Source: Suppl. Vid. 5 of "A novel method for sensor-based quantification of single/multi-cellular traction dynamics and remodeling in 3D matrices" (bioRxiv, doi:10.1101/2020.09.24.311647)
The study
The authors build a soft PDMS sensor in which a droplet of cells in rat-tail collagen I sets between two grips. One grip is on a soft spring; its displacement times its stiffness gives the force along the spring axis.

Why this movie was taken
It follows a tissue holding a small number of CAF05 cells (human colorectal cancer-associated fibroblasts), few enough to track individually. The cells are unlabelled, in grey transmitted light (phase contrast in the matching figure). The top has two side-by-side views of collagen between grips; the paper does not say whether they are two focal planes or two tissues. Below, for at least part of the movie, a plot shows traction (0 to 180 nN) against time (0 to 30 h); the first point is near 2.7 h. Imaging was generally every 5 min. The ROCK inhibitor Y-27632 was applied and later washed out in this experiment; whether the movie covers this is not stated. No scale bar or clock.

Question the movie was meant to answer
How do the shape and position of the cells, and the force on the sensor, behave over time?

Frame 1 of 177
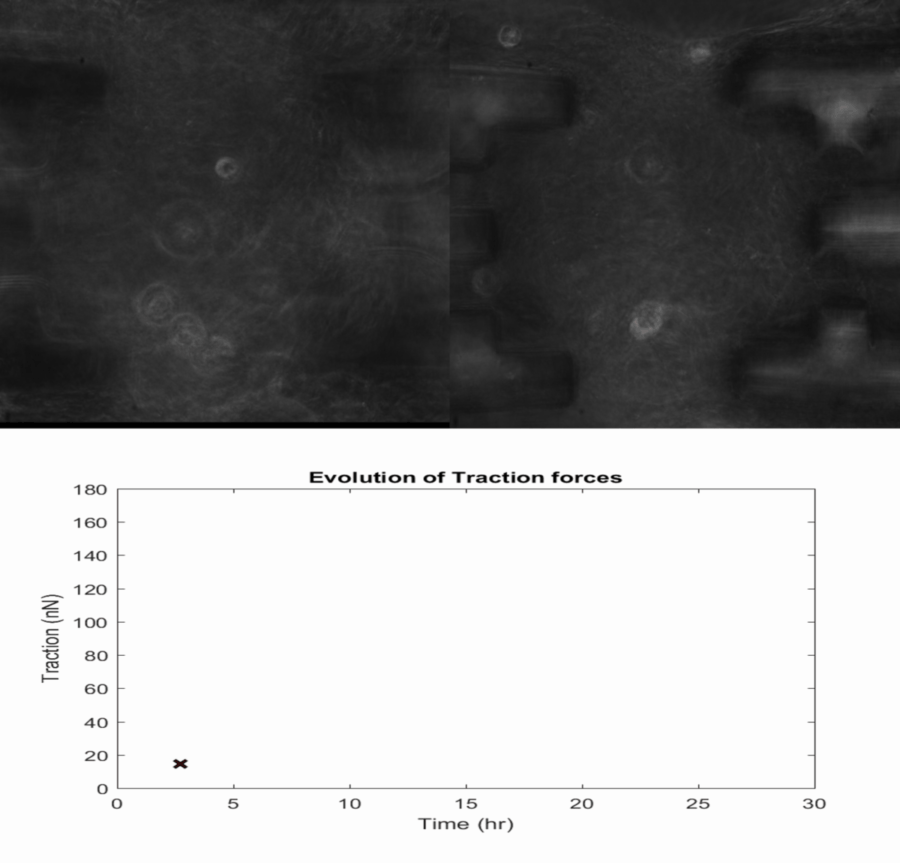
A handful of cancer-associated fibroblasts sits in a collagen I gel held between two grips, one of them on a soft spring. Fibroblasts in such gels normally bind fibrils through integrins, extend protrusions and pull with actomyosin, which Rho/ROCK signalling activates by promoting myosin light-chain phosphorylation. Fibrils carry that pull to the grips, so the spring reads the net force along its axis; pulls across the axis, or balanced locally within the gel, register weakly or not at all. With so few cells, the experiment can ask how each one's spreading and movement relate to the total force.

At about 2.7 h the cells are still mostly round, with no clear long protrusions. Several show as rings of different sharpness, which suggests they lie at different depths, so ring diameter is not cell size. Three lie close together in one view, and a compact, irregular one sits mid-gel in the other, perhaps starting to change shape. The fine fibrillar collagen already spans the grips, and fibres run along the gel edge beside one small bright cell, though whether that cell aligned them cannot be told yet. Traction is only about 15 nN, consistent with cells that have barely engaged the matrix, although some of this could be residual tension from gel setting.

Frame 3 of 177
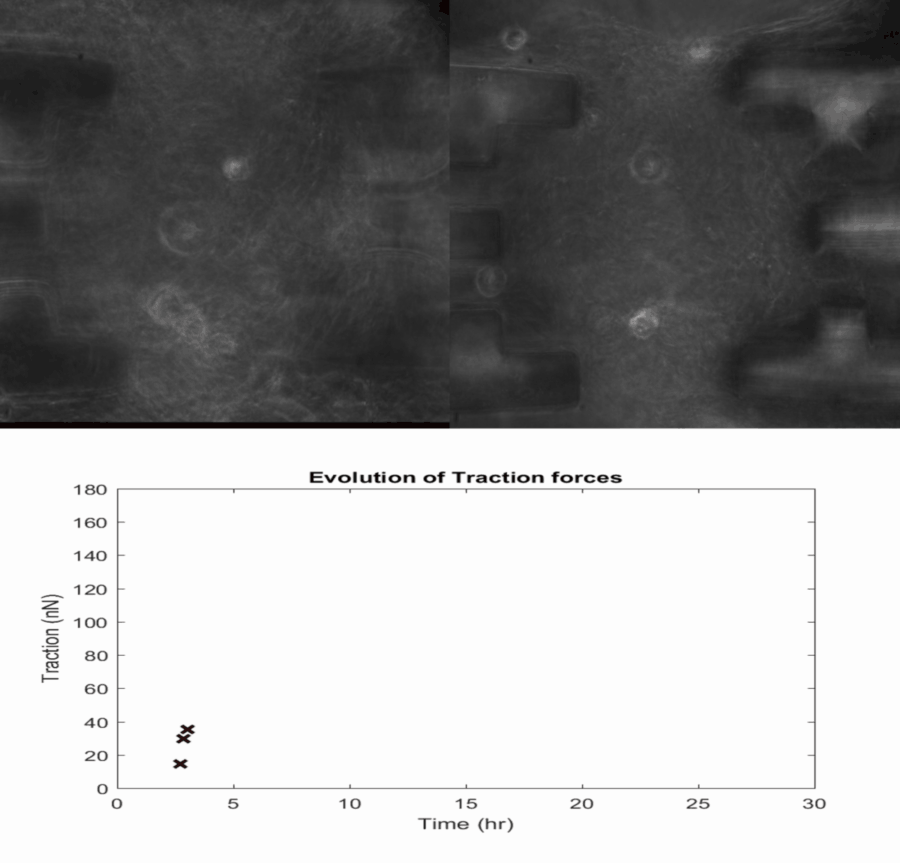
The tissue's pull on the spring more than doubles in about 20 minutes, from roughly 15 to 30 and then 35 nN, with most of the gain in the first step. Early tension may therefore be building before any cell visibly elongates: the fibroblasts remain rounded, without clear long protrusions. Fibroblasts in other collagen gels can pull through fine protrusions and nascent integrin adhesions that would be hard to resolve here, so actomyosin loading of nearby fibrils is a plausible source. A rise of some 20 nN is within what a few fibroblasts can produce, but three points cannot exclude gel settling or measurement error.

The irregular mid-gel cell now looks more compact, with faint fibrils leading away from it, as might be expected if it were drawing in collagen. However, grips and other cells change sharpness too, so a focus shift could explain this, and the force cannot yet be assigned to any one cell.

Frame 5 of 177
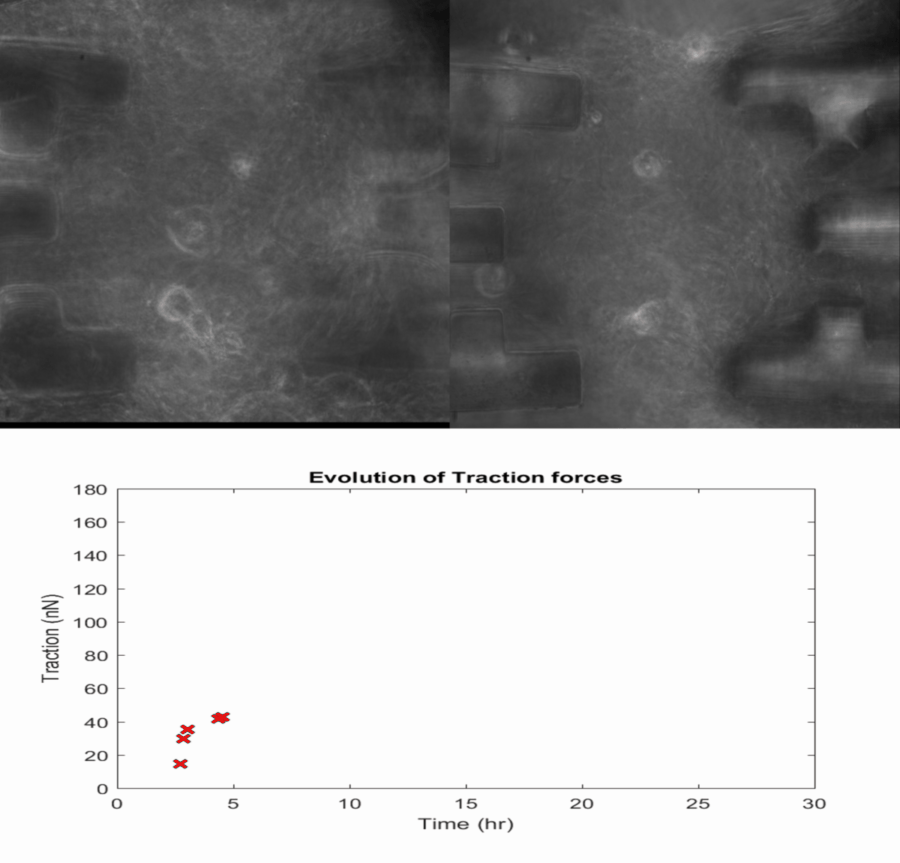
The tissue keeps gaining tension, but far more slowly: traction goes from about 35 to 42-43 nN across a roughly 1.3 h gap in the readings, after rising some 20 nN in the preceding 20 minutes. Slowing would fit cells taking up slack in the collagen and then approaching a temporary balance between actomyosin pull and the resisting fibrils and spring; early gel settling that is now fading would give the same curve. The views seem to continue at their usual pace through this gap, so they are probably earlier than the force now plotted beside them, by about 1.3 h.

The irregular mid-gel fibroblast has lost its rounded outline and become angular, with a pointed side and wispy material around it, perhaps beginning to protrude and gather fibrils. The compaction noted earlier was therefore not a lasting trend. Focus has shifted too, since a neighbouring cell's ring sharpens, so spreading is not yet secure. In the other view, one set of grips and the nearby cells appear to move toward the opposite grips, but those grips sharpen as they do so and the matching grips in the first view hardly move, so this is refocusing rather than gel shortening. The other fibroblasts remain mostly round.

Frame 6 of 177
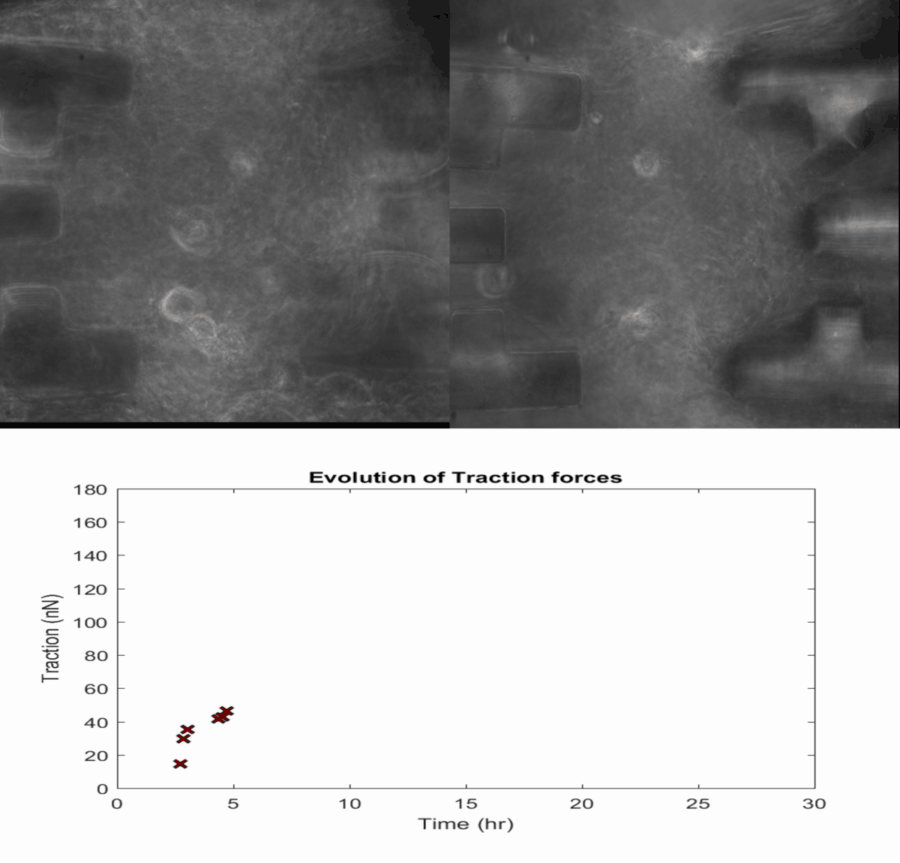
The tissue is still gaining tension: traction rises from about 43 to 46-47 nN by roughly 4.7 h. The last three readings climb about 5 nN in 20 minutes, more than twice the average rate across the preceding gap, which weakens the earlier idea of a temporary force balance, although the step is small and the measurement scatter is unknown. Continued actomyosin loading of the fibrils is likely, with residual gel settling still possible. In the view with the clustered cells, the nearby grips again appear to shift toward the opposite side and the cluster's largest cell moves with them, but the grips in the other view do not follow, so refocusing explains this better than gel shortening or migration.

No fibroblast has clearly elongated. The irregular mid-gel cell loses its pointed side and looks blunter, so the angular shape noted earlier was transient or focus-related, not established spreading. The cluster cells also appear rounder, but their focus changes too.

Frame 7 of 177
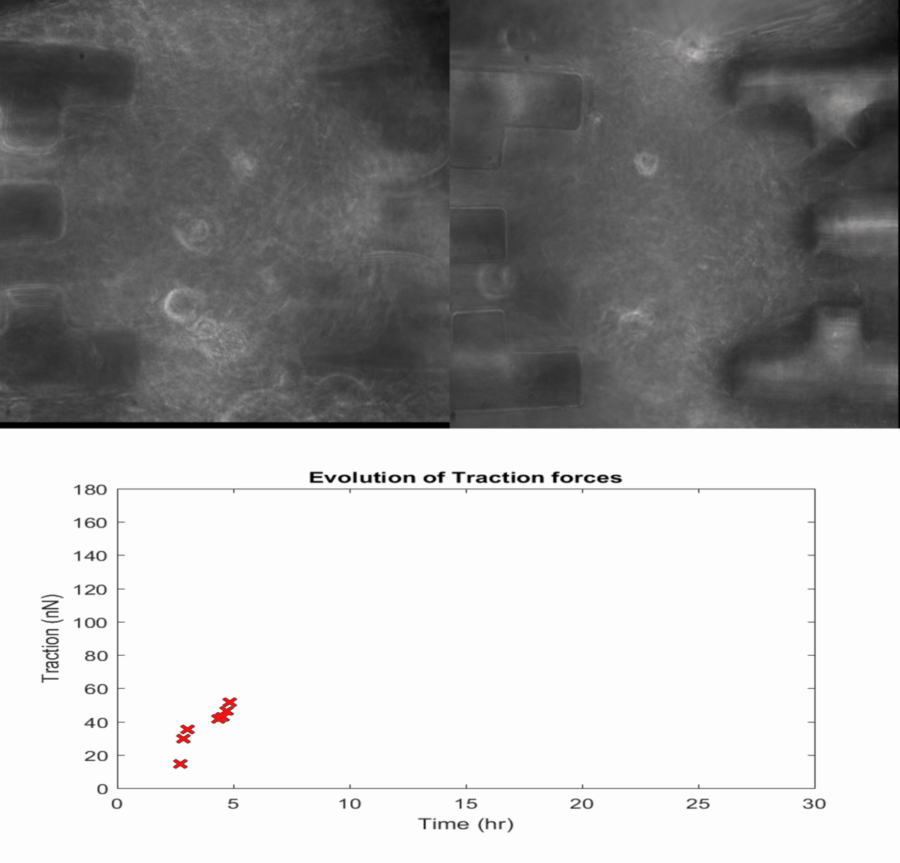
The tissue is tightening faster: traction climbs from about 46-47 to 52 nN, and the recent steps have grown from roughly 1 to 3 to 5 nN. Slack or settling that was simply running out should give shrinking steps, so this favours active actomyosin loading of the collagen, although a few points with unknown scatter cannot settle it. In the view with the cluster, the nearby grips and the cluster's largest cell shift slightly further, again without a matching shift in the other view, so this is not evidence of gel shortening.

The small cell at the edge of that cluster loses its ring-like outline and becomes a granular, irregular patch extending away from its neighbour. It may be starting to spread and gather fibrils, but a change in focus could do the same. The irregular mid-gel fibroblast in the other view looks fainter and flatter, without a lasting protrusion. No cell has clearly elongated in these views, which probably date from about 3.7 h, when tension was already some 35-42 nN, so early force still leads visible shape change.

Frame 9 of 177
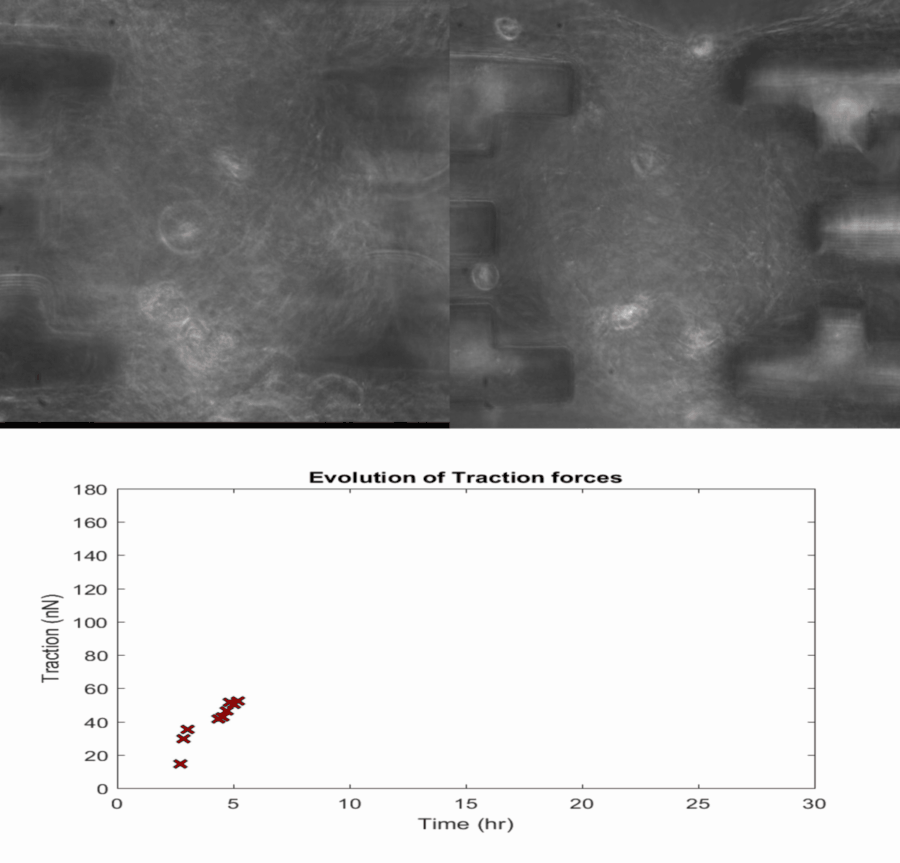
The tissue's tension pauses just above 50 nN: traction goes from about 52 to 51 and then 53 nN by roughly 5.2 h, changes too small to separate from scatter. The acceleration noted earlier has not continued. Actomyosin pull may be briefly balanced by the collagen and spring, or cells may be remodelling adhesions without adding net axial force.

In the view with the irregular mid-gel fibroblast, that cell becomes a brighter, oblique patch with wispy edges, and a second patch appears near the opposite grips, with faint curved fibrils around both. These cells may be protruding and gathering collagen, but other cells blur or sharpen at the same time, so a focus shift could produce much of this. No long protrusion is secure.

The grips beside the cluster now return close to their first position, and nearby cells follow. Such a large swing, with no matching step in traction, confirms that refocusing moved them and that it says nothing about relaxation of the gel.

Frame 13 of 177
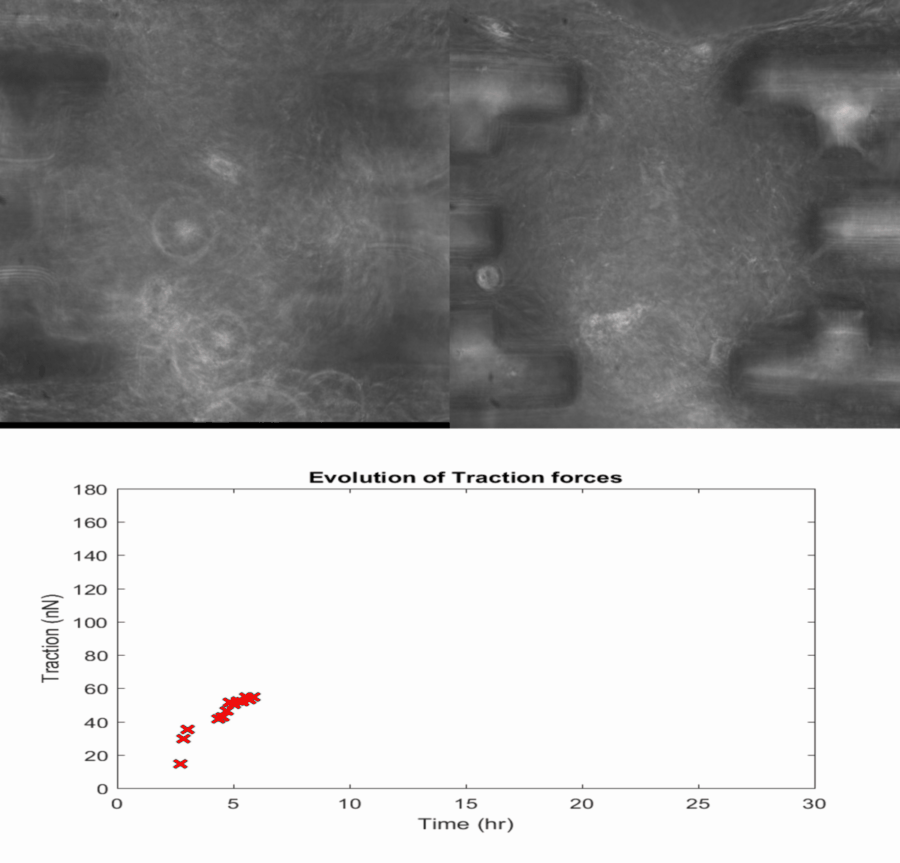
The tissue's plotted tension holds nearly steady while individual fibroblasts change shape: traction creeps only from about 53 to 55 nN by roughly 5.9 h, with a small dip on the way. The two probably do not coincide, because the views still trail the plot and cover about 4.0-4.5 h, when tension was only reaching about 43 nN. The shape changes may therefore accompany the early build-up rather than a plateau. The irregular mid-gel fibroblast lengthens steadily into an oblique, granular streak reaching toward the nearer grips. This progressive change is better evidence for protrusion, perhaps with collagen gathering, than its earlier flickers, though the cell is also losing contrast. Outside the grips, near the gel edge, a cell that was round becomes a slender streak and stays that way, probably having spread along fibrils there; its pull may reach the spring only weakly.

The fibroblast beside the opposite grips shrinks to a small outline and the upper mid-gel cell fades into fine streaks, through spreading or a depth change. A small cell between the nearer grips stays round, so spreading is not synchronous. How much net force the new protrusions add cannot be read from the values plotted beside them.

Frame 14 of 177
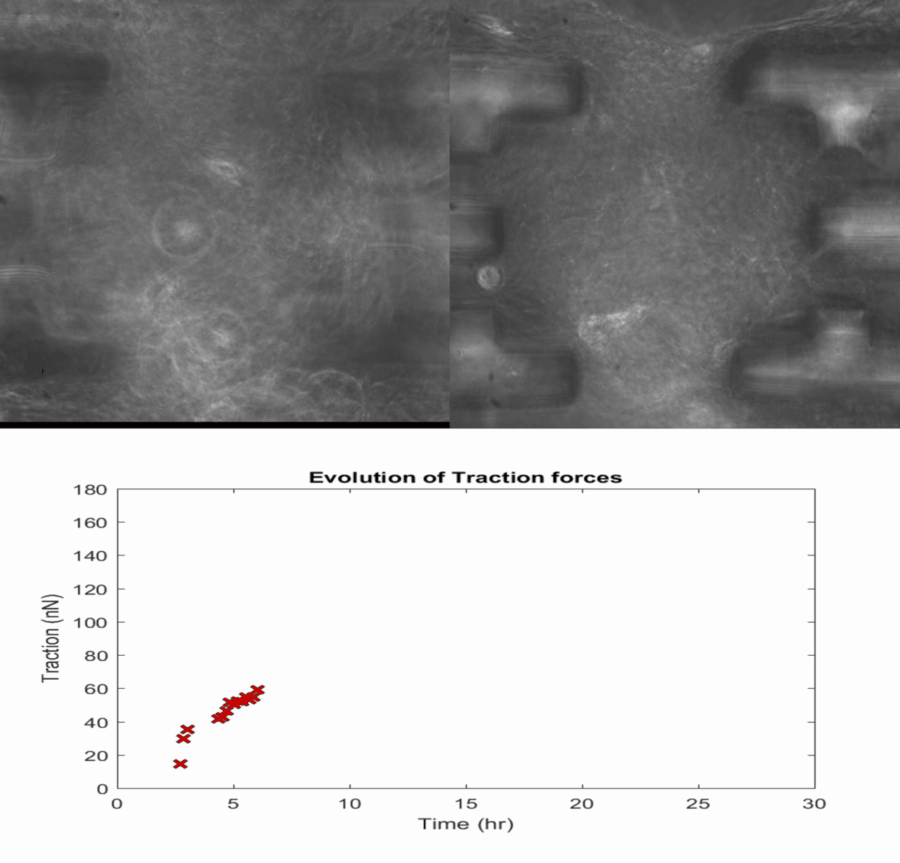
The tissue's tension edges up again: traction goes from about 55 to 59 nN by roughly 6 h, the highest reading so far. This single step is only slightly larger than the recent scatter, so it hints that the near-plateau is ending without proving it. The oblique fibroblast near the grips keeps its elongated form, and its end nearest them becomes more pointed and distinct, which strengthens the case for a lasting protrusion. Such a cell could be adding to the pull by loading fibrils anchored at that grip.

In the other view, the fibroblast above the cluster narrows from a blurred oval to a tapered streak, perhaps polarising. A small cluster cell and a larger one near the gel margin lose their rings amid brighter fibrillar texture; spreading and collagen gathering are possible, but a depth change could erase rings too. Another cluster cell keeps its ring, and the small cell between the grips stays round, so engagement with the matrix still appears uneven.

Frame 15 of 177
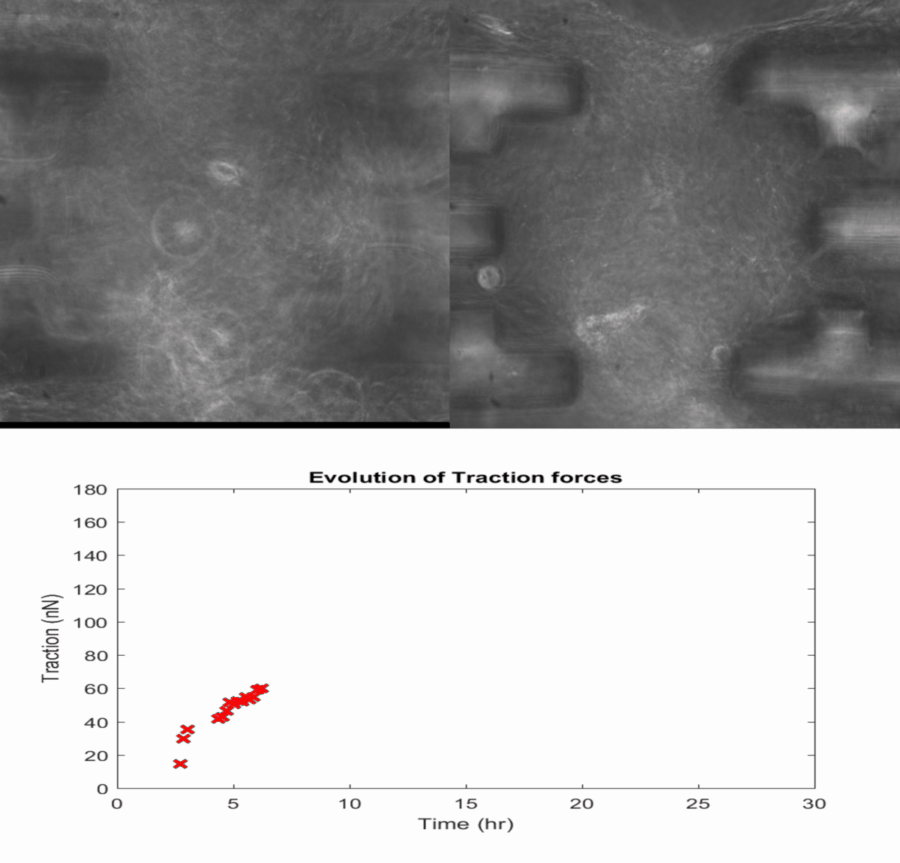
The tissue holds its higher tension: traction reads about 60 nN at roughly 6.2 h, next to 59 nN before. A second reading at this level makes the last step less likely to be scatter and suggests a modest real gain over the mid-50s plateau, probably from actomyosin pull on fibrils that are already engaged.

The oblique fibroblast near the grips keeps its elongated, granular form, so its protrusion now looks stable, and it remains the best visible candidate for a sustained pull, though the force cannot be assigned to it.

The fibroblast above the cluster is a ringed oval again, so its tapered streak was not lasting polarisation; it probably drew in a short protrusion, or tilted in depth. The small cell beside the opposite grips regains its outline while the lower cluster cell fades into fibrillar texture. The grips and the other cells keep their sharpness, so a general refocus is unlikely and these look like changes in the individual cells. The cell between the nearer grips is still round, so spreading remains uneven.

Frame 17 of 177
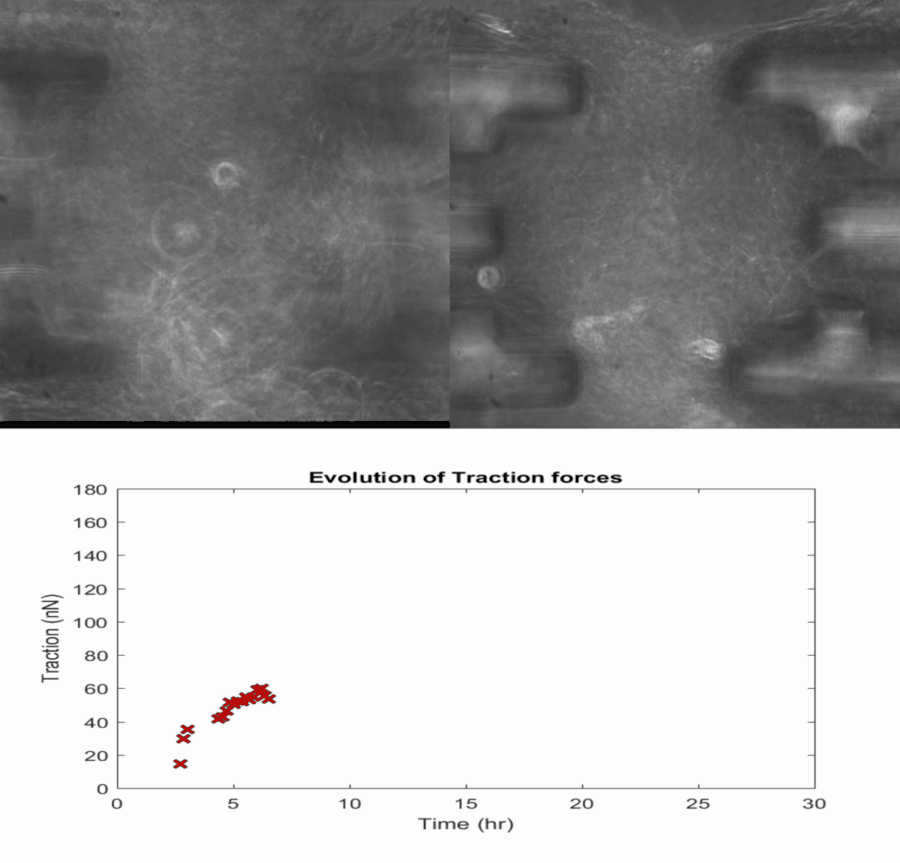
The tissue loses a little tension for the first time over two successive readings: traction falls from about 60 to 56 and then 54 nN by roughly 6.5 h. The gain I favoured as real was therefore short-lived or scatter, and tension is back at its mid-50s level. A cell weakening or releasing some adhesions, or redirecting its pull off-axis, could cause such a small drop.

The small fibroblast beside the opposite grips changes most. Its faint ring brightens, then becomes a larger, irregular patch lying slightly further into the gel. The grips and the round cell between the nearer grips look unchanged, so a general focus shift is a weaker explanation; this cell is probably beginning to protrude or move, although it could be changing depth. Meanwhile the oblique fibroblast keeps its orientation but fades, perhaps thinning or leaving focus. In the other view, the cell above the cluster goes from oval to a rounder ring, further evidence against stable polarisation. None of these changes can be tied to the force drop.

